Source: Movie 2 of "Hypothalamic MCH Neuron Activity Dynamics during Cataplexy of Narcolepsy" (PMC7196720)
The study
The authors image calcium in melanin-concentrating hormone (MCH) neurons of freely behaving orexin knock-out mice, a model of narcolepsy, and compare sleep/wake states, including cataplexy (sudden loss of muscle tone while awake).

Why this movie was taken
It covers the exposure to milk, a palatable food used as a positive emotional stimulus, in mouse MLCH03 (MCH-Cre+/-/Hcrt-/-). Cre-dependent GCaMP6s (brighter when calcium rises) was delivered to MCH neurons by AAV in the lateral hypothalamus and imaged through an implanted GRIN lens with a head-mounted miniature microscope at 5 frames per second. Upper left: calcium movie in greyscale. Upper right: night-vision video of the mouse in its cage, synchronized. Below: EEG (upper trace) and neck-muscle EMG (lower trace); the numbered axis scrolls past a vertical red line, which appears to mark the current moment. Played at 8x speed. No spatial scale bar is given.

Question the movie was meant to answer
How does the calcium signal of MCH neurons relate to the mouse's behavior and its EEG/EMG state while it explores and drinks milk?

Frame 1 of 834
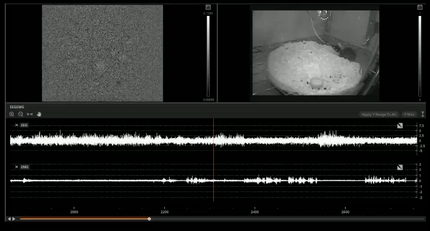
MCH neurons of the lateral hypothalamus are the cells under test. They project widely through the brain, and in other work they are linked to REM sleep, feeding and reward. Orexin neurons, their neighbours, normally stabilise wakefulness. This knock-out mouse lacks the orexin peptides, so REM-like loss of muscle tone can intrude into waking as cataplexy, often triggered by pleasurable events. GCaMP6s reports the neurons' calcium, an indirect and slow readout of spiking, while EEG shows cortical state and EMG shows neck-muscle tone. The experiment asks whether exploring and drinking milk engages these cells, and whether any response follows the behaviour or the brain state.

At this moment the population is mostly quiet: only one or two faint, soma-sized patches rise above the noise near the middle of the field, too weak to call firm activity. The mouse is a dark, compact shape at the back edge of the bedding, away from the small round object in front, probably the milk dish. Its neck muscles were active shortly before the current-time line, at about 2310 on the axis, presumably seconds, but are now nearly silent. With moderate EEG amplitude, this fits quiet rest or drowsiness; low EMG alone cannot distinguish these from sleep or cataplexy.

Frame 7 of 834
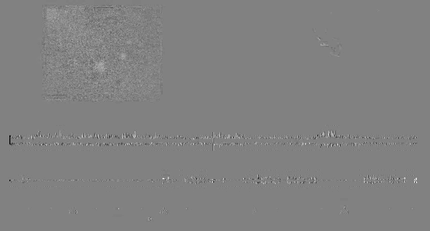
Two MCH neurons near the middle of the field may be raising their calcium slightly. The soma-sized spots that were barely above noise now stand out at the same places, which supports the earlier reading that they are real cells rather than noise. The rest of the population shows no comparable focal rise, so this would be a sparse response, probably a few extra spikes in individual cells rather than a shared surge. The picture is damaged by video decoding and shows mostly differences from a lost image, so neither the size of the rise nor the absolute GCaMP6s level can be trusted.

The mouse shifts a little where it sits, as faint changes around its body and head cable show, but it has not gone to the dish. Small movement argues mildly against complete immobility, though it does not settle brain state. EEG and EMG amplitudes cannot be read here, so linking the two cells to movement or arousal would be premature.

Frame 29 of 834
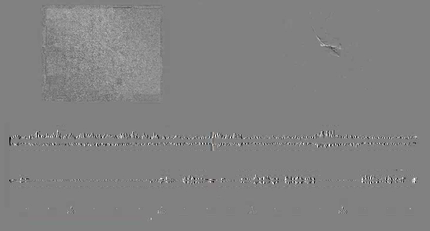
The two MCH neurons near the middle of the field do not sustain their apparent rise. The larger spot disappears first, within a second or two, while the smaller one lingers for several more and then sinks into the background. A brief calcium rise after a few spikes, cleared by pumps and buffers as GCaMP6s releases calcium, would look like this, and the different endings suggest separate firing rather than shared drive. On the left a soma-sized patch turns darker than its surroundings and recovers within about 3 seconds, and a fainter one lower in the field darkens more slowly. These may be neurons whose calcium has fallen, but the damaged picture still shows differences from a lost image, so they could also be cells that happened to be bright in that image.

The later brightening spreads across most of the field without outlining cell bodies. It is more likely background, focus or decoding drift than a population surge.

The mouse remains in the same place, with changes confined to its outline and cable, and shows no approach to the dish. EEG and EMG still cannot be scored, so nothing ties the fading signals to a brain state.

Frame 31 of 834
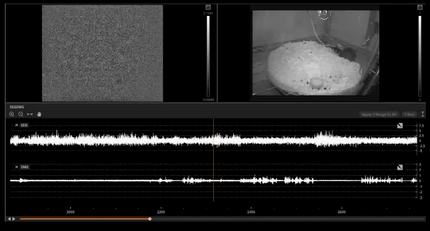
Most MCH neurons remain near their resting calcium level. With the intact picture back, no cell body clearly stands above the grain, so the broad brightening described earlier was a decoding effect, not a population surge. The two possible responses in the middle of the field have left no sustained signal. A faint dark patch persists lower down, but by itself it cannot show that a neuron has been inhibited.

The mouse still sits at the back edge of the bedding, away from the dish, and its neck EMG is almost flat at about 2316 on the axis. The EMG bursts that ended shortly before suggest a brief bout of waking movement. EEG amplitude starts to grow at the current-time line while muscle tone stays low, so the cortex is probably synchronising as the mouse drifts toward drowsiness or light NREM sleep. Quiet MCH neurons would fit that state, since in other work they fire most in REM sleep, though sparse spikes could escape detection here.

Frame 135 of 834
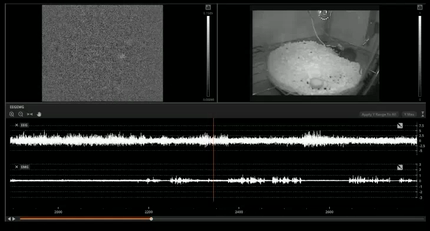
A few MCH neurons become active while the mouse stays still, each on its own schedule. The neuron right of the middle flashes first, within two seconds, dims for about ten seconds, then returns and is still bright. The larger middle neuron comes on as the right one dims, stays up with interruptions, then drops to the noise, recovers once and is gone by now. A third cell farther to the upper right flickers repeatedly, and so, faintly, does the cell at the lower site that had looked dark, so that site is probably a neuron whose calcium can move both ways. Rises that start and stop separately over seconds suggest short spike bursts in individual cells, not one shared surge, and most of the field stays at baseline.

The mouse remains at the back edge, away from the dish, for about 28 seconds (axis about 2316 to 2344). Its neck EMG is nearly flat apart from one small blip, and EEG amplitude is mostly raised, dipping near 2340, which still fits drowsiness or light NREM sleep. Some cells therefore fire in this state. The compressed EEG cannot rule out a REM-like state, but neither milk nor exploration can explain this activity.

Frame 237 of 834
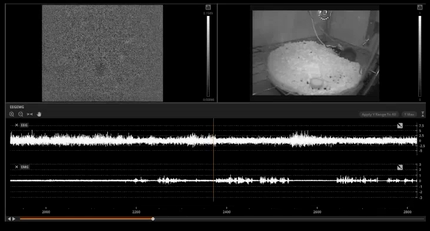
The same MCH neurons keep firing in overlapping bouts as the mouse stays still, and then the activity weakens. The right-hand neuron stays raised, with fluctuations, for about 20 seconds before it sinks toward the noise. The larger neuron just below the middle fires twice: a burst with the right-hand cell at the start, then, after about ten seconds near baseline, a longer bout of about five seconds. It then drops below its surroundings and stays dark for some seven seconds, up to the present. If the display shows change from a baseline, this cell has gone from spiking to below its average calcium, through lost excitation or added inhibition. A tissue shift under the lens is a poor explanation, because the neighbouring cells do not darken with it. Cells on the left, lower down and at the upper right flicker weakly.

Over these 27 seconds or so (axis about 2344 to 2371), the mouse does not approach the dish and its neck EMG stays flat. EEG amplitude is raised at first, falls close to its waking level around 2350 to 2358, then rises again, consistent with unstable, light NREM sleep or drowsiness. About 6 seconds ahead on the trace, EEG amplitude drops just as EMG bursts begin, which suggests an awakening.

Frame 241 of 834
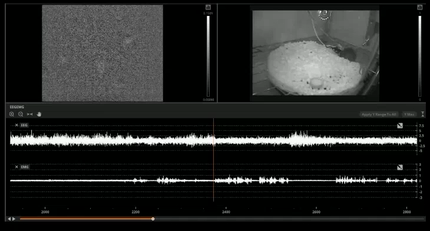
Several MCH neurons raise their calcium at nearly the same time. Within about a second the neuron slightly below the middle switches from darker than its surroundings to brighter, while the cell at the upper right and one on the left stand out a little more. Most of the field stays at baseline. A shared excitatory input could do this, but three or more of these cells also rose together several times during the preceding minute of rest, so chance overlap of independently flickering cells would look the same. GCaMP6s can rise within a second after a spike burst; the neighbours keep their places, which makes a tissue shift an unlikely cause of the middle cell's reversal, although the signals remain weak.

The mouse has not moved, its neck EMG is still flat, and the raised EEG amplitude continues to the current-time line at about 2372. The EMG bursts and EEG drop are only about 5 seconds ahead, so this rise precedes visible waking. Because similar rises came and went without waking, it cannot be read as a signal that predicts or drives it.

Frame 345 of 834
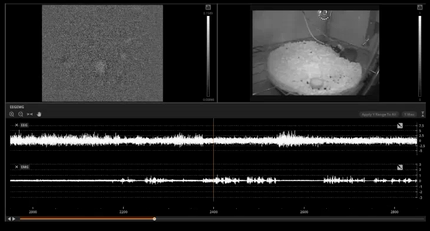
The mouse wakes, and within about ten seconds MCH neurons show their strongest activity so far, in a changed set of cells. At about 2376 on the axis, EEG amplitude falls as neck EMG bursts begin, a typical shift from sleep or drowsiness to an activated cortex with returning muscle tone. At that moment only weak signals flicker in the right-hand, upper-right and lower cells that were active at rest.

Over the next five seconds the right-hand and lower cells brighten. An elongated cell near the top, silent throughout rest, then switches on with the middle cell, and both peak at about 2384 to 2386. A rounder cell just above the middle, also silent at rest, rises weakly for the first time, while the cell on the left falls below its surroundings and stays there. The cell near the top fades over about ten seconds. The middle and right-hand cells then alternate: the middle one drops to the noise near 2397 while the right one flashes, and it has only just risen again at 2400. Arousal or movement thus probably recruits cells that rest did not. A uniform tissue shift would hardly produce rises, a fall and alternation side by side.

The mouse moves its head and cable but stays at the back edge, so drinking cannot explain this activity.

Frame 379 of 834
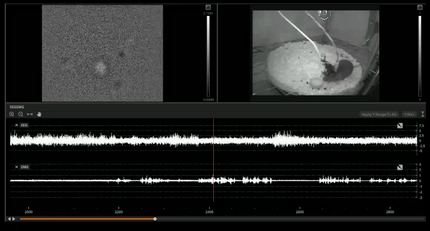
MCH neurons diverge as the awake mouse begins to explore. Over about 9 seconds it leaves the back edge, crosses the bedding and brings its head close to the presumed milk dish, though drinking is not visible. Low-amplitude EEG and continuing neck EMG bursts fit active waking, with no sign of cataplexy.

The neuron just below the middle stays mostly active, dipping briefly as the mouse comes forward and then recovering. The cell to its upper right brightens twice during the early movement, but within about 3 seconds turns darker than its surroundings at the same place, while another dark patch appears lower down. If the display shows change from a baseline, these two cells have probably fallen below their average calcium, through less excitation or added inhibition, while the middle cell keeps firing. Walking could shift the tissue or focus, especially during the shared dip, but a simple uniform shift would not easily leave neighbours with opposite signals. Exploration may therefore engage only some MCH neurons, and this change precedes any visible drinking.

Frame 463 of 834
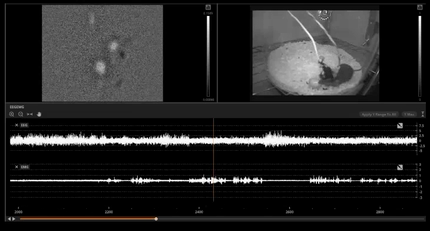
A small group of MCH neurons fires in repeated short episodes as the mouse shuttles between the cage edge and the presumed milk dish. Over about 22 seconds (axis about 2409 to 2431), the mouse leaves the dish, goes to the back edge, then returns, turns its head across the bedding, and finally stretches forward to put its snout at the dish rim, probably sniffing or starting to drink. Low EEG amplitude and EMG bursts show active waking, without cataplexy.

The cell above the middle brightens during the retreat while the middle cell weakens. Both are low as the mouse comes back, then rise together as its head turns away from the dish, at about 2423. The middle cell returns to the noise within a few seconds while the upper one only dims, and both climb again at the rim, joined by a cell near the top. Because the middle cell has been both active and quiet near the dish, proximity alone does not explain its firing. Changing sensory or motivational input is a plausible driver, though movement artefact remains possible.

The right-hand dark patch fills in for about five seconds while the upper cell is low and deepens when it brightens. Part of that darkness may therefore be a shadow from the display's background removal. It cannot be all, since the patch first appeared while the upper cell was quiet.

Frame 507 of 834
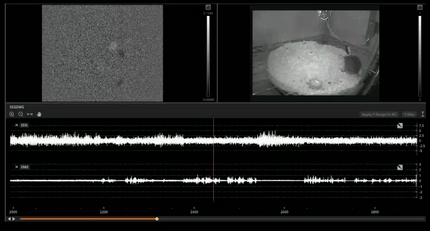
A small set of MCH neurons fires in overlapping episodes while the mouse investigates the presumed milk dish, then quietens after it leaves. For about 6 seconds the snout stays at or over the rim, consistent with sniffing or drinking, though licking cannot be resolved. The middle cell dims and recovers while the cell above it stays bright, and the cell near the top flares briefly. Such separate time courses suggest shared input plus cell-specific drive.

The mouse then lifts its head away, but the middle pair stays active for a few more seconds, so the activity does not require dish contact. By about 2443 the mouse is at the cage edge; the middle cell has sunk into the noise and its upper neighbour is faint, a drop GCaMP6s could show within about two seconds once spiking stops. Because that neighbour brightened during the previous retreat, leaving the dish has no fixed effect. The dark patches persist, and low-amplitude EEG with continuing EMG bursts still indicates active waking.

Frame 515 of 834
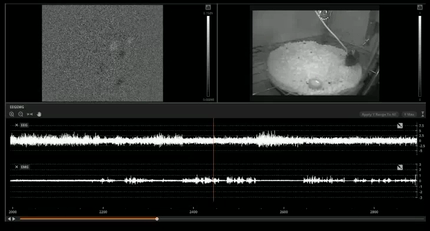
A second MCH neuron joins the one that was still faintly active as the mouse changes posture at the cage edge. Over about 2 seconds (axis about 2443 to 2445), the cell above the middle stays slightly raised, and a neighbour to its upper right rises weakly from the noise. A faint dark spot also appears lower left of them, while the two established dark patches persist. A few extra spikes in individual cells could give such a small rise, but the posture change and these changes appear together in one display step, so their order cannot be read and a small tissue shift remains possible.

The mouse turns or reorients abruptly, with its cable drawn straight, and stays away from the dish. Continuing neck EMG bursts and low-amplitude EEG fit active waking, with no collapse suggesting cataplexy. The modest rise may accompany head or body movement, or the arousal behind it, and needs no milk contact.

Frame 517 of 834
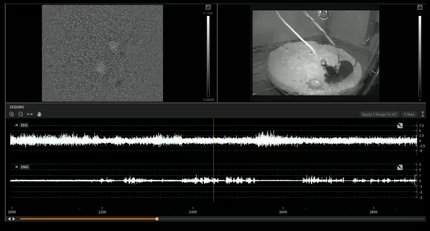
The MCH neuron just below the middle switches from below its surroundings to clearly raised calcium as the mouse comes back toward the presumed milk dish. The faint dark spot described in the last note lies at about this cell's position, so it was probably this neuron at a low point. The cell above the middle stays raised, while its weak upper-right partner sinks into the noise and the dark patch beside it also fades. A spike burst could raise GCaMP6s this much in the second or two that passed, but the calcium change and the mouse's move arrive in one display step, so tissue shift remains possible. Against it, this cell made the same switch earlier while the mouse was still.

The mouse has left the cage edge and holds its head near the dish without visible contact. Neck EMG stays active and EEG low, as in exploratory waking, so renewed approach may re-engage this pair before any drinking.

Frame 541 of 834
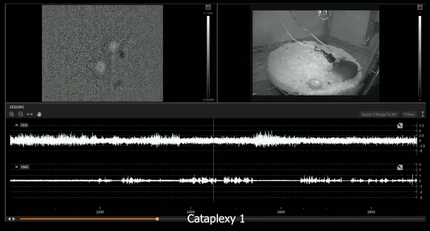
MCH neurons change partners as the authors' caption "Cataplexy 1" comes on, at about 2447, but loss of muscle tone is not yet visible. With the snout still near the dish and little body movement, the middle cell sinks into the noise and the one above it stays weak, while a neighbour just to its right turns from the established dark patch to faintly bright. The pattern then reverses: the middle cell becomes strongly bright, its upper partner strengthens, and the right neighbour turns dark again. Cell-specific excitation or inhibition fits better than tissue shift for the first switch; the second coincides with an abrupt turn toward the back edge, so movement could contribute.

The middle cell's fall near the dish and rise on leaving weaken the earlier idea that renewed approach re-engages this pair.

The mouse then holds nearly still for about 2 seconds with EEG still low. At about 2451, EMG activity continues; a quiet gap lies several seconds ahead. Cataplexy may be starting, but brief immobility alone cannot establish it.

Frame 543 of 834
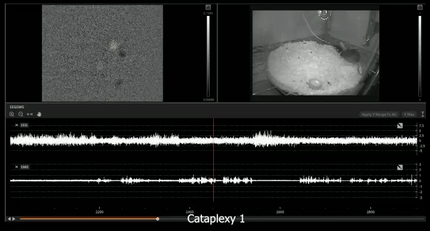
The middle MCH neuron loses most of its calcium signal while its upper partner stays bright, as the mouse walks to the back edge. At about 2453, one display step (a second or two) after being strongly bright, the middle cell is down to less than half and only faintly above the noise. If it stopped or nearly stopped spiking, GCaMP6s could decay about that fast, though movement may contribute. The upper cell and both dark patches hold their places, which argues against a simple uniform tissue shift and for separate drive to the two neurons. The middle cell rose as the mouse turned away from the dish and falls as it goes further, so retreat does not set its firing either.

Walking needs postural tone, so the earlier stillness was probably a pause, not the start of cataplexy. Despite the "Cataplexy 1" caption, EMG bursts reach the current-time line with low-amplitude EEG; the quiet gap lies about six seconds ahead. The middle cell's fall therefore precedes any visible loss of tone, but one such drop cannot show that it predicts cataplexy.

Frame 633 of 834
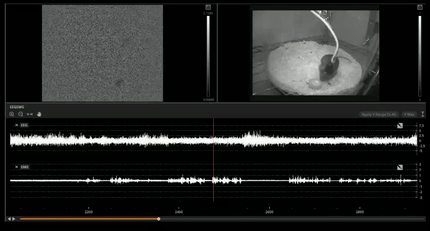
The mouse enters cataplexy, and its active MCH neurons fall silent as muscle tone goes. At about 2458 on the axis, neck EMG drops abruptly to a flat line for about 15 seconds. The mouse, settled at the back edge a second or two before, does not move, and EEG amplitude stays low, unlike in the earlier light sleep. Abrupt nuchal atonia of at least 10 seconds is one of the criteria used for cataplexy in mice [PMC8896372]. Such a switch out of active waking fits REM-like motor inhibition intruding into wakefulness, probably because orexin no longer stabilises the circuits that suppress it.

The upper cell fades steadily over the six seconds before tone is lost and reaches the noise just then, alongside a faint, brief rise in its right and upper-right neighbours. As EMG falls silent, the middle, left and right-hand cells turn darker than their surroundings, suggesting calcium below average. The left and right-hand ones return to background within about eight seconds; the middle one dips again several times. No cell brightens clearly while EMG is flat. The upper-right cell hovers barely above background, no more than its usual flicker. These neurons therefore show no sustained REM-like firing that would drive the atonia.

Tone returns abruptly at about 2473, and the mouse is soon at the dish rim, yet only the lower dark patch remains visible: neither recovery nor this dish visit immediately re-engages the cells.

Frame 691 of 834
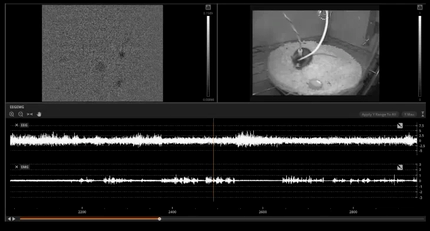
The pair of MCH neurons silenced around cataplexy re-engages about 6 seconds after muscle tone returns, so their capacity to respond was not lost. They stay quiet while the mouse's snout is at the dish, then the middle cell and its upper partner brighten together as it swings its head away from the rim (about 2479). The middle cell reaches its strongest signal so far, with weak signals from cells on the left and near the top. The shared onset suggests common excitatory input. The middle cell fades first, while the upper one lasts about three seconds longer, so their firing is not locked together.

Both fade as the mouse halts, stretched out on the bedding, from about 2485 to 2490. Its neck EMG dips close to flat for only two or three seconds, then bursts resume and it turns, so this is not another sustained attack. From about 2487 the middle cell is darker than its surroundings, alongside the two established dark patches, consistent with calcium below its average, and it stays so as the mouse moves again. Dish contact again fails to predict activity. The fall in step with the pause suggests that motor activity, or the arousal behind it, supplies part of the drive, although movement artefact could contribute.

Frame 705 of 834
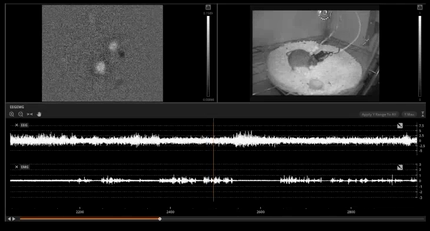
The same pair of MCH neurons turns on again as the mouse breaks off from the presumed milk dish. The mouse returns to the rim and holds its snout there for a second or so, while the middle cell stays darker than its surroundings and its upper partner is silent. The mouse then lifts its head, and the middle cell switches from dark to faintly bright. Within another second or two, as the head swings further away, both cells are strongly bright (axis about 2495).

The staggered start suggests spike bursts from a shared input that reaches threshold at slightly different times. The right-hand dark patch keeps its place beside them, so a simple tissue shift is unlikely, although the lower patch fades.

This is the second dish visit since cataplexy with silence during contact and firing on leaving. The pair also fired at the rim before the attack, so this is no fixed rule; reorienting, or a signal after sampling, is a possible drive. Low-amplitude EEG and EMG bursts indicate active waking.

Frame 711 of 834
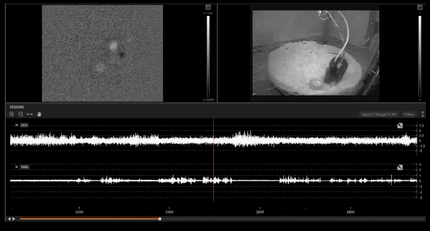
The two MCH neurons that fired as the mouse left the dish now separate. Within about 2 seconds (axis about 2497), the middle cell falls from strongly bright to about a third of its peak, while its upper partner does not dim. GCaMP6s could decay about this much if the middle cell stopped or nearly stopped spiking soon after its peak, while the upper cell probably keeps firing. The middle cell also faded first in the previous episode, which supports a shared onset followed by cell-specific excitation or inhibition. The right-hand dark patch keeps its place, so a simple tissue shift is unlikely to explain the drop, although the mouse has moved quickly.

The mouse has turned and crossed the bedding to stand beside the presumed milk dish, without visible snout contact. The middle cell's fall accompanies this return, as in its silence at the last two dish visits, but the upper cell's persistence shows that dish proximity does not silence the pair together. Low-amplitude EEG and continuing neck EMG bursts still fit active waking.

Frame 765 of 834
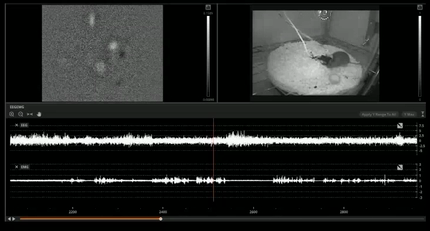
The same MCH neurons now fire during dish contact, with a third joining late. Over about 14 seconds (axis about 2497 to 2511), the mouse turns and puts its snout at the rim. The middle cell first sinks into the noise, then brightens during contact beside its still active upper partner, while a cell on the left rises faintly. About five seconds after the middle cell recovers, the cell near the top comes on. By then the mouse has displaced the dish, which confirms physical contact, though licking remains unresolved.

As the mouse withdraws toward the back edge, all three stay raised. This weakens the recent pattern of silence at the dish and firing on leaving; it better resembles the dish visit before cataplexy. Sampling, reward value or arousal could supply overlapping input, with cell-specific drive setting each onset. The right-hand dark patch stays in place, arguing against a simple shift. Low-amplitude EEG and continuing EMG bursts indicate active waking; the next long quiet EMG stretch lies about 25 seconds ahead.

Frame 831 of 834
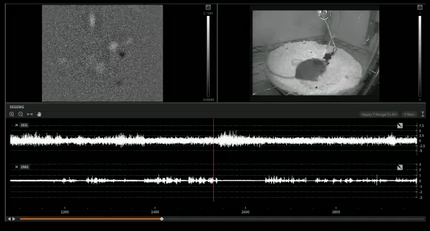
The same few MCH neurons fall silent one after another as the mouse pauses, then recover when it moves again. After its withdrawal from the dish the mouse holds still for about five seconds (2511 to 2517), and its neck EMG sinks to nearly flat for about three. The middle cell reaches the noise first, the cell near the top next and the upper cell last, within about four seconds. The middle cell then turns darker than its surroundings and stays so for about a second or two after EMG bursts return and the mouse steps off. This repeats the order of the earlier pause, so silence in these cells is not confined to the long attack: a short, quiet halt brings it too. The halt is too brief to call cataplexy on EMG alone.

As the mouse crosses the bedding and reaches the dish, the middle and upper cells return together (2521). The middle cell dips while the upper one holds, brightens strongly again, then fades as the cell near the top and the one on the left strengthen. By now (axis about 2529) the dish lies behind the mouse. Renewed movement, arousal or handling the dish could supply the drive; movement artefact would hardly give this changing order.

EMG bursts still show waking. About 10 seconds ahead, EMG falls silent as EEG amplitude rises, unlike the first attack; this could be sleep or a different cataplexy pattern.

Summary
MCH neurons fire in short, cell-specific bursts, which GCaMP6s reports over seconds, and different neurons take the lead in different states. From about 2310 to 2376 on the axis, in seconds, the mouse sat still with low EMG and a raised but fluctuating EEG amplitude, probably drowsy or in light NREM sleep. The middle, right-hand, upper-right and lower cells flickered, while the cell above the middle and the one near the top were silent. At waking, EEG amplitude fell, EMG bursts began, and stronger activity followed that brought in those two cells.

Once the mouse explored and visited the presumed milk dish (about 2403–2455), the middle, upper and near-top cells fired in overlapping episodes, while the right-hand and lower cells mostly fell below their surroundings, probably below average calcium. At about 2458 muscle tone vanished for about 15 seconds with low-amplitude EEG, consistent with REM-like motor inhibition no longer restrained by orexin. The upper cell had faded over the preceding six seconds, and no cell clearly brightened. Tone returned at about 2473, and the middle pair re-engaged about 6 seconds later. Firing then waxed and waned through further dish visits until about 2529, and stopped during two brief halts.

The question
The movie answers it partly. MCH activity is strongest in active waking, but only in a subset of cells (frames 345–541 and 645–831). Weaker activity in a partly different subset occurs during rest (39–253), and no cell clearly brightens during cataplexy (567–621). That silence is not specific: the same cells also fall silent when the mouse halts for a few seconds and its EMG dips (667–685, 767–785), and they can stay silent briefly with EMG active (633–639, 787–793).

Dish contact does not set firing: the cells can be active (463–487, 723–741) or silent (639, 693) at the rim. Licking is unresolved, so a response to milk itself cannot be established. There is one mouse and one long attack, and the calcium signal is noisy and open to movement effects. The cells keep their positions throughout, however, so simple sideways tissue shift does not explain the changes; a change of focus is not excluded.

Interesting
1. The right-hand and lower cells are raised at rest and mostly below their surroundings from the first walk to the dish onward, while the upper and near-top cells are silent at rest and active in waking. MCH neurons may include rest-active and wake-active groups, as a review has suggested, and local GABA neurons are known to inhibit MCH cells [PMC8019792]. Confidence is high that the signals are opposite, moderate that this means two groups, low that inhibition causes it. The right-hand cell's darkness deepens when its bright neighbour fires, so background removal adds to it; the lower cell has no such neighbour. Raw fluorescence over many state changes, then local GABA-receptor block, would test this.

2. The middle and upper cells follow neck EMG with a delay of about 2–5 seconds during waking (rank correlation about 0.6–0.7, also when the attack is left out). Motor activity or its arousal may drive them, and their silence in cataplexy may partly reflect stopping. Confidence is moderate in the link, low in the cause. It is not a plain movement signal: in the companion predator-odour recording, with cells at matching positions and so probably the same mouse, the sites of the upper and near-top cells stay flat while the animal moves. In other work large MCH activity waves accompany novel rather than familiar objects [PMC8019792], so interest in the dish could matter. Comparing matched movement with and without milk, or with an empty dish, would separate these.

3. The middle cell and its upper partner often start close together, but the middle cell fades first in several episodes (543, 667, 711, 771). Shared input with cell-specific inhibition or excitability could explain this. Confidence is moderate in the pattern, low in the mechanism. Cross-correlation over longer recordings, then paired recordings in slices, would test it.

